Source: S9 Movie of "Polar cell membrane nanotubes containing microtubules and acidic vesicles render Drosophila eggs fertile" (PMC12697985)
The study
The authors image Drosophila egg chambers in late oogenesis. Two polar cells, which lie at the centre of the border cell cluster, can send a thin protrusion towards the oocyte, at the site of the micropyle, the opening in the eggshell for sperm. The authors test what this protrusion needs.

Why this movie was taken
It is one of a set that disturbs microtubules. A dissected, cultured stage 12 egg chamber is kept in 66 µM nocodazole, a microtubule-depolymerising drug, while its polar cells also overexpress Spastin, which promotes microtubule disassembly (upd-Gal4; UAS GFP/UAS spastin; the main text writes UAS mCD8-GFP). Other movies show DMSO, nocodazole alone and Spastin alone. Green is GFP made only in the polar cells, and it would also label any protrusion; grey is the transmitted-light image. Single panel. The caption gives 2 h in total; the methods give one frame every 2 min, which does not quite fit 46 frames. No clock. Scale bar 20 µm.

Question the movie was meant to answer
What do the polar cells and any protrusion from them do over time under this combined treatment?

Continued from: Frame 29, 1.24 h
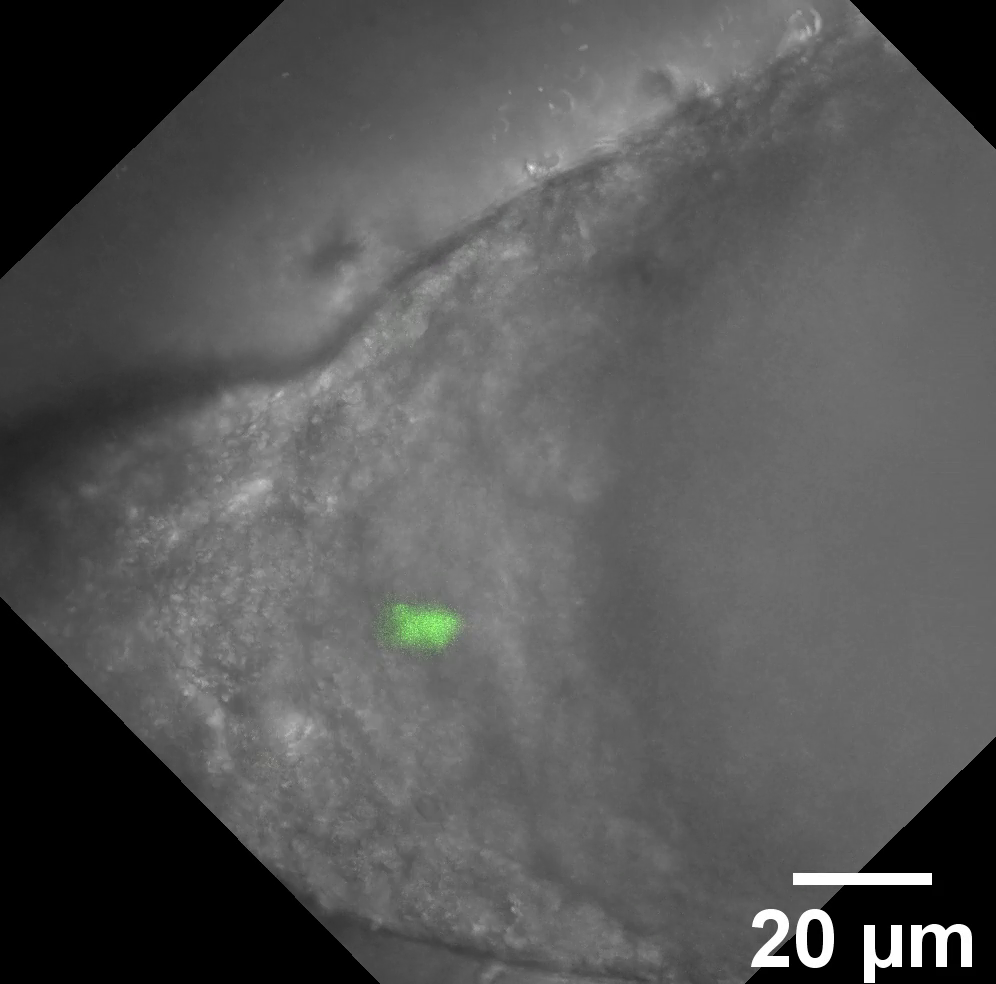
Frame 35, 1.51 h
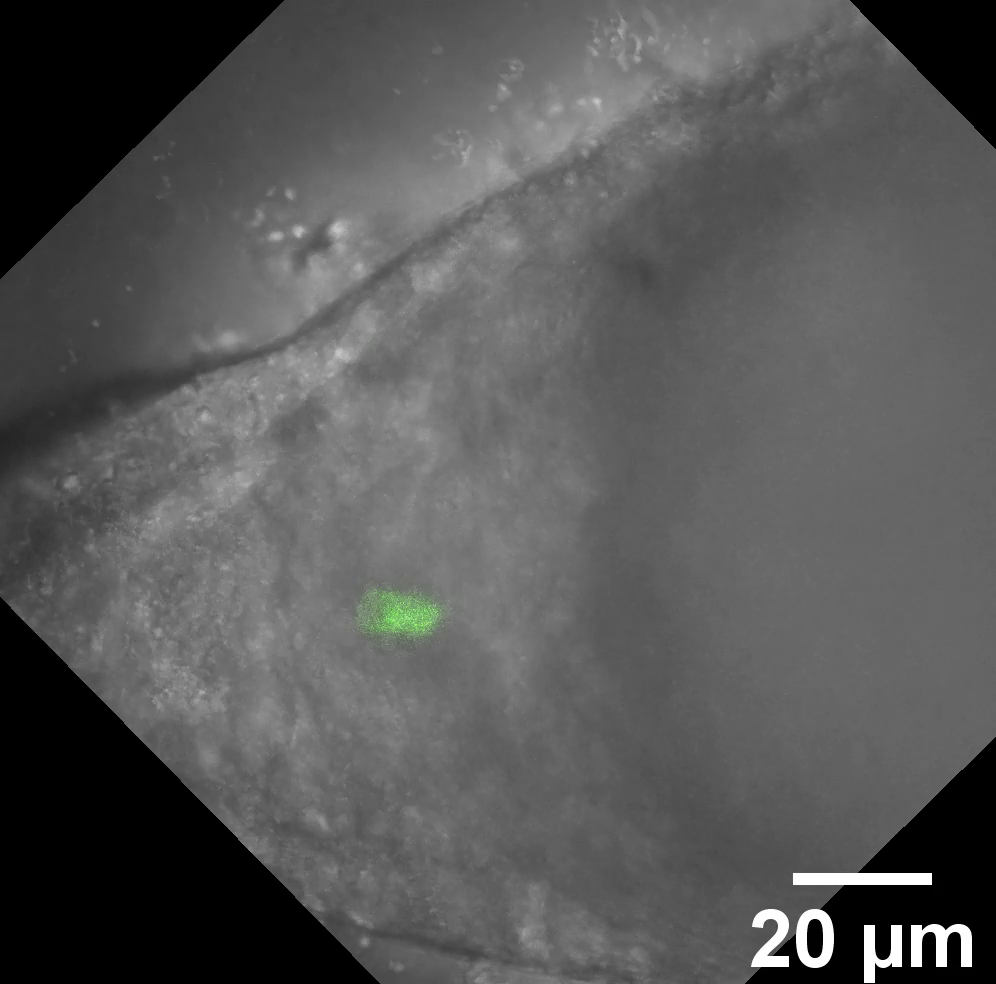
The polar cells still extend no labelled process at about 90 minutes. Their GFP-positive body drifts another 3 µm or so away from the oocyte and about 2 µm sideways, the sideways part mostly late. The oocyte's blurred border hardly moves, so the gap widens by roughly 3 µm. Direct pushing by the oocyte therefore explains this drift less well than it did before. The bright streak in the anterior tissue also shifts anteriorly by a few micrometres, and the nearby chamber wall moves outward as its indentation straightens, so the cells are probably carried by relaxing or rolling tissue rather than crawling.

Their labelled body remains blunt and about 12 µm long, but its dim anterior part becomes a clearer rounded lobe around the middle of the interval, with a faint rim. This may be the second polar cell entering the optical section; if so, the earlier anterior dimming was probably cell position rather than loss of signal. Vesicle-like detail sharpening beside the wall supports a plane change. The lobe faces away from the oocyte, so it is not the expected protrusion.

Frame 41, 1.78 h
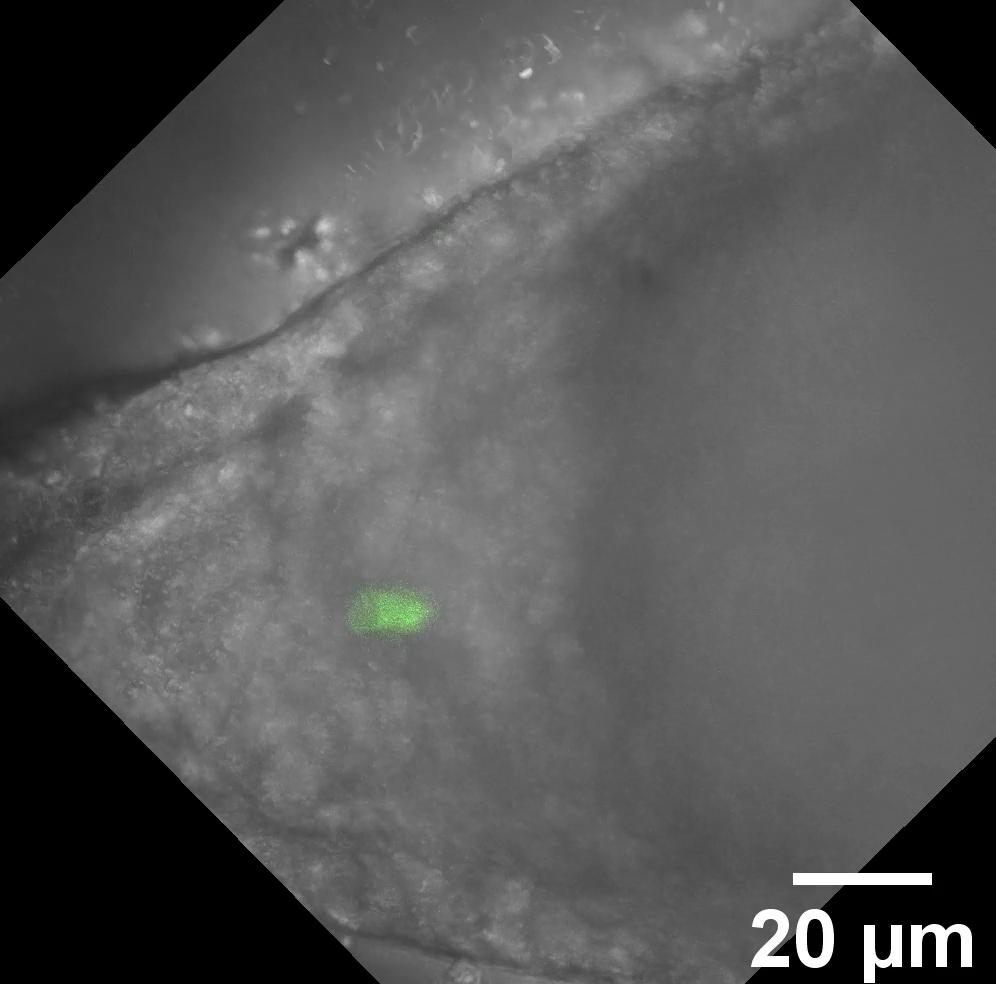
The polar cells still extend no labelled process after about 107 minutes of culture, so with microtubules attacked in two ways they show no sign of building the protrusion. Their GFP-positive body stays blunt and 12-13 µm long. Its dimmer anterior lobe persists beside the brighter oocyte-facing part, which fits two neighbouring polar cells at different depths better than one cell losing its contents. The body drifts only about 1.5 µm anteriorly, most of it in the first few minutes, and its small sideways movement reverses.

The tissue beside the chamber wall moves with them: its vesicles, the wall's indentation and the deeper remnant tissue next to them all shift about 2 µm anteriorly. A dark cleft between the granular outer layer and the deeper tissue gradually becomes continuous. The outer layer may be stretch follicle cells, but both sides of the cleft move alike, so it is more likely a boundary coming into focus as the chamber rolls than one layer sliding over the other. The oocyte's blurred border also advances slightly, so the cells are probably still carried passively. Without a control here, failure to extend cannot be assigned to microtubule loss alone.

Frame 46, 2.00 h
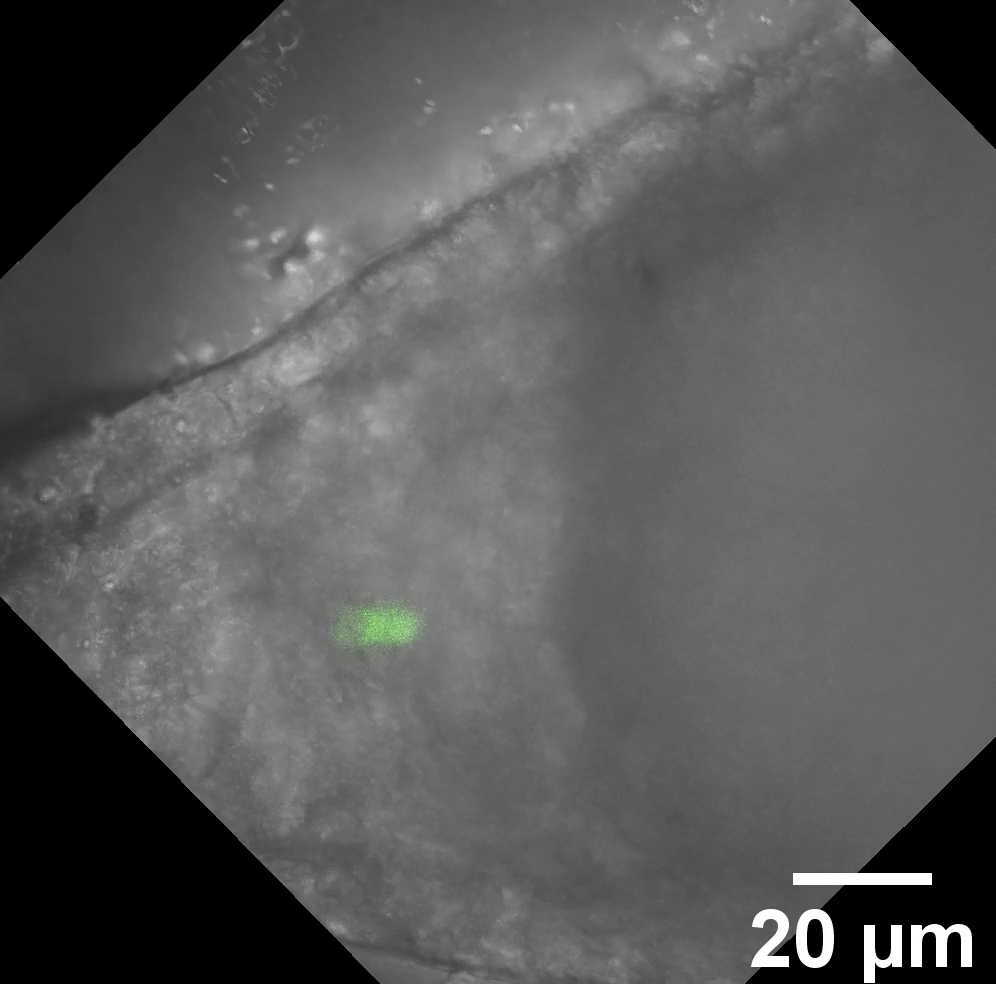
The polar cells end two hours of culture without ever showing a labelled process, and they are still being carried passively. Their GFP-positive body stays blunt and about 12-13 µm long while drifting steadily, roughly 2 µm anteriorly and 2 µm sideways. The dark cleft and the vesicle-rich layer inside the chamber wall shift by a similar amount in the same direction, so polar cells and surrounding tissue probably move together as the chamber rolls or relaxes. The oocyte's border also advances about 1-3 µm and sharpens, leaving a gap near 20 µm that the cells do not enter.

Their dim anterior lobe stays distinct from the brighter part, supporting two polar cells at different depths. The labelled body is now slimmer, about 6.5-7 µm wide against about 11 µm at the start, and its GFP signal has fallen to roughly a quarter. Dimming by bleaching or depth makes the outline look narrower, so this cannot be read simply as shrinkage. Both cells remain in one piece and labelled, so gross cell breakdown is an unlikely reason for the missing protrusion. Microtubule loss could explain it, but with no visible process at the start, this movie cannot separate failed growth from earlier retraction, or exclude a faint or out-of-plane process.

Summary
The polar cells lie at the centre of the border cell cluster and can send a thin process toward the oocyte, where the micropyle forms. Here nocodazole acts on the whole chamber while Spastin attacks microtubules in the polar cells alone. At 0.00 h the cells form a blunt, GFP-positive body about 13 µm long with no visible process, and there is still none at 2.00 h. From about 1 h the anterior end is clearly dimmer, and by about 1.5 h it forms a distinct lobe, probably because the two cells lie at different depths. Over the movie the GFP signal falls to roughly a quarter and the labelled outline narrows from about 11 to 6.5-7 µm, with little change in length.

The cells move about 20 µm anteriorly and 11 µm sideways in two hours. The oocyte's border beside them advances by a similar distance, roughly 17-20 µm, so the gap starts and ends near 20 µm. Much of the surrounding tissue drifts with them, which suggests passive transport by a pressing oocyte, contracting or relaxing tissue, or a rolling chamber. The rounded nurse cell remnants lose their outlines, at least partly because the optical section changes.

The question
The polar cells stay compact and blunt, move with the tissue, and show no labelled protrusion at any time. The movie answers what they do clearly within the visible plane: 0.00, 0.71, 1.51 and 2.00 h all show the gap to the oocyte empty of labelled process.

It only partly addresses what the protrusion needs. With no process visible at the start, it cannot show whether growth failed, retraction came earlier, or the process is faint or out of plane, and it does not show microtubules. The study's other movies help: with DMSO, with 66 µM nocodazole alone and with Spastin alone, the cells taper into a stub or process in the first frame and carry a clear one at the end; at 132 µM nocodazole they carry only a short stub for most of the movie. A blunt body with no stub is therefore peculiar to the combined treatment among these movies, which fits the two attacks adding up. With one chamber each and different starting states, that is support rather than proof.

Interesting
1. The polar cells and oocyte border move anteriorly by similar distances, although not in step throughout, and the remnant tissue ahead of the cells often moves too. The oocyte may press the whole mass forward, or the chamber may roll. The shared movement is fairly clear; its cause is uncertain. Tracking all three in z-stacks, with muscle removed or its contraction blocked, would test this.

2. The polar cell pair becomes visibly unequal, with a dimmer anterior end from about 1 h to 2.00 h. This could reflect depth, unequal expression, or a difference between the cells that might affect which extends a process. Depth seems likeliest, with moderate confidence. A membrane and nuclear marker imaged in z-stacks would resolve it.

3. GFP weakens strongly and the labelled body narrows while its length hardly changes. The DMSO and nocodazole-alone movies also lose about half their signal, so bleaching or deeper position is likeliest and dimming is not specific to this treatment. Poorer membrane delivery of mCD8-GFP without microtubules, or some real thinning of the cells, remains possible; confidence in that is low. Comparing z-summed GFP and cell volume with DMSO controls at matched exposure, plus recovery after bleaching, would test it.

